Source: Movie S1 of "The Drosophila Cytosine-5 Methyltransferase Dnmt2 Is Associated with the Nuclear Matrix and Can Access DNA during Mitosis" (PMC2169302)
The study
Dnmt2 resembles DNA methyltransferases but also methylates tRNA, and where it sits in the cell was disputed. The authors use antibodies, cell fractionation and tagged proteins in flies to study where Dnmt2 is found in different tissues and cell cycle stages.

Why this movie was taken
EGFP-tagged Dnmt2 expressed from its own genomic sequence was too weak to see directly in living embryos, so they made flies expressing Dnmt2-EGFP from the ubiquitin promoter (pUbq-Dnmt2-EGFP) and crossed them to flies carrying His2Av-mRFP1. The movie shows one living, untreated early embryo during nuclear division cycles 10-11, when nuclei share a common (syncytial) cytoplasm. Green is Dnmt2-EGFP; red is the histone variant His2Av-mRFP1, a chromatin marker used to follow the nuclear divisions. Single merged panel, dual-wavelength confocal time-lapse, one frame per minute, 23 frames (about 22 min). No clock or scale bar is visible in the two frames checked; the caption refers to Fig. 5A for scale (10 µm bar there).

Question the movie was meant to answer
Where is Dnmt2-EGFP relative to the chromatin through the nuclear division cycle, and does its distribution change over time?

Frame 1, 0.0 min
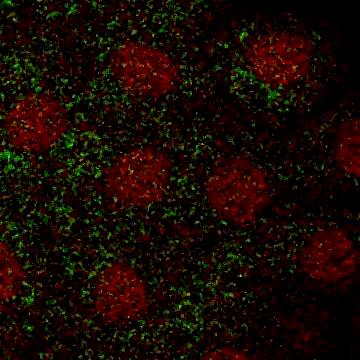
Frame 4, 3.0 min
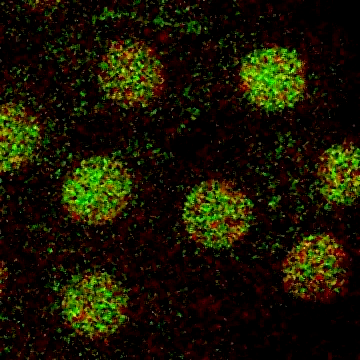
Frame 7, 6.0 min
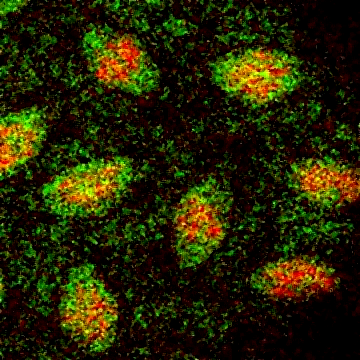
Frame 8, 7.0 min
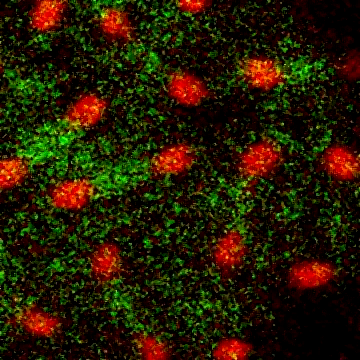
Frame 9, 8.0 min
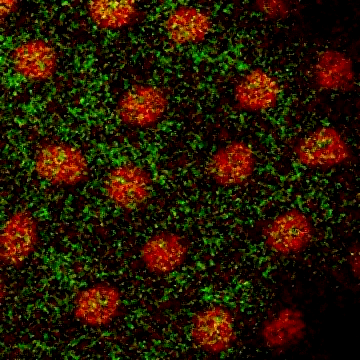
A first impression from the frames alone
Dnmt2 overshoots in pre-metaphase nuclei, then partly returns to the cytoplasm before the spindle is finished. Within one frame interval, nuclei that excluded Dnmt2 become far brighter than the cytoplasm, which is nearly emptied. One minute later, as plates form, the cytoplasm is already refilling while the spindle region stays enriched. The strongest concentration therefore comes before metaphase and recurs in both mitoses. Simple equilibration through an opened envelope predicts equal levels, not an excess that then relaxes. Possible causes are a burst of import or lost export while the envelope is still mostly closed, a short-lived nuclear binding partner (tubulin, matrix, RNA), or exclusion of soluble protein by organelles around the nucleus. The gain in the section exceeds the visible cytoplasmic loss, so supply from other depths is likely.

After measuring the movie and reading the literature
Dnmt2 fills nuclei, then the contrast eases
As each of two divisions in one fly embryo begins, the enzyme Dnmt2 enters nuclei to a level above the cytoplasm, and by the next frame the difference has shrunk a little, mostly because the cytoplasm brightens again; the movie's dark display makes this look far more extreme than it is.

What this movie cannot give comes first: it has no nuclear-envelope marker, depth stack, inert fluorescent protein or raw intensities, and it shows one embryo. So the cause of what follows is untested.

At the start of both mitoses, Dnmt2-EGFP goes from slight exclusion to strong enrichment in nuclei in one frame step. In the next frame, as chromosomes gather towards a plate, the surrounding cytoplasm brightens in 15 of 16 tracked nuclei (6/6 and 9/10) and nucleus-minus-cytoplasm contrast falls in 14 of 16. The first reader saw a real, repeating change.

Three parts of that reading do not hold. First, the nuclear level itself does not relax in the first mitosis (0/6 down) and falls only slightly in the second (7/10). Second, the emptied cytoplasm is mainly display: 82% and 74% of ring pixels are at or near black in frames 4 and 17, whereas Fig 5A shows those first-mitosis frames with lit cytoplasm. After a fit that allows for clipping, a smaller dip and recovery remain, in every distance band measurable before and after. 'Gain exceeds loss', and so supply from other depths, cannot be argued from clipped values. Third, the timing is unsafe: Fig 5A labels frames 3-8 as 0, 5, 6, 8, 9 and 11 min, while Methods state 1-min intervals.

I first thought shrinkage of the compartment explained the return. Green area does drop (x0.71 and x0.87), but a further test weakens this: in the first mitosis area grows back without lasting cytoplasmic loss, and shrinkage in the second depends on threshold. Red background also dips with green, so it cannot exclude a focus change. The easing has no established cause.

The excess itself is a known kind of behaviour. In worm oocytes, tubulin and inert tetrameric GFP concentrate in the nuclear space at breakdown and disperse at anaphase, attributed to organelles being kept outside; the authors cite tubulin and dextran excess in fly embryos. In fly embryos, membranes stay out of the spindle region while several proteins are enriched there. Specific binding remains possible: free EGFP did not accumulate in another fly tissue (Fig S1), and Dnmt2 fractionates with the nuclear matrix (Fig 3).

The source paper reports the rapid entry into prophase nuclei and the spindle-like phase and shows the excess in Fig 5A, without measuring it. What is left as new is a small dip and easing of contrast in one embryo: a minor case of a known kind.

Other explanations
1. The whole overshoot is display, gain or focus. FOR: heavy clipping; green drifts upward through the movie; no z-stack. Red cannot serve as an independent focus control, because red and green are correlated pixel by pixel in cytoplasm (0.65-0.71) and red background also dips at frames 4 and 17. AGAINST: nucleus and ring change unequally (M1 +8.9 against +32.5; M2 -6.6 against +22.1), in two mitoses, so not one common offset. As source of the extreme size: very likely. As source of everything: 0.2.

2. Brief specific binding to matrix, RNA or tubulin partners. FOR: Fig S1, matrix fractionation, colcemid sensitivity. AGAINST: diffuse filling; no prophase perturbation; nuclear level does not fall in M1. 0.15.

3. Import burst or lost export while the envelope is still closed, then leak. FOR: highest contrast comes while nuclei are round; Polo-GFP enters Drosophila nuclei before breakdown. AGAINST: envelope state unknown, 0/6 nuclei fall in M1, interval unsure. 0.1.

4. Supply from other depths: the stated reason (gain exceeds visible loss) is invalid under clipping; cannot be tested in one plane.

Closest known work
Nearest opened: PMC11222656, C. elegans oocytes. SAME: soluble tubulin and inert tetrameric GFP concentrate in the nuclear volume at breakdown rather than equalise, and disperse at anaphase; volume exclusion favoured. It cites about 1.6-fold tubulin excess and dextran concentration in Drosophila embryos (Yao 2012) and 1.5-fold tubulin in S2 cells (Schweizer 2015); neither was opened. DIFFERS: other protein and cell; persistence through metaphase I, no early easing described in the passages read.

PMC2169302 (opened, source): SAME: Dnmt2-EGFP entry into prophase nuclei and spindle-like phase. DIFFERS: no time course of levels.

PMC6261614 (opened), Drosophila syncytial embryos: SAME: Ran, Cyclin B and free tubulin enriched in the spindle region, Polo entering at mitotic onset, membranes excluded. DIFFERS: not Dnmt2, no dip and recovery in the passages read.

Abstract only: PMC4114980 (Chromator binds free tubulin); PMC10214854 (nuclear F-actin peaks in prophase in zebrafish).

LEFT AS NEW: only the small cytoplasmic dip and recovery, with contrast easing, for Dnmt2 in 14/16 nuclei of one embryo.

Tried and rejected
Raw nucleus/cytoplasm ratios: denominator clipped. Absolute ratio: needs the unknown black point; assumed offsets 100-200 give about 3.5-1.9 at frame 4 and 2.6-1.7 at frame 5, so only direction is safe. Red background as focus control: rejected, coupled to green. Contraction as the full explanation: demoted, since area regrows without lasting cytoplasmic loss in M1 and M2 shrinkage depends on threshold. Depth supply from total green: clipping. Red-defined masks in the spindle stage: replaced by green-defined masks. Whole-field registration across anaphase: failed (correlation 0.21 and 0.17). Figure pixels were not in the sandbox and were judged by eye.

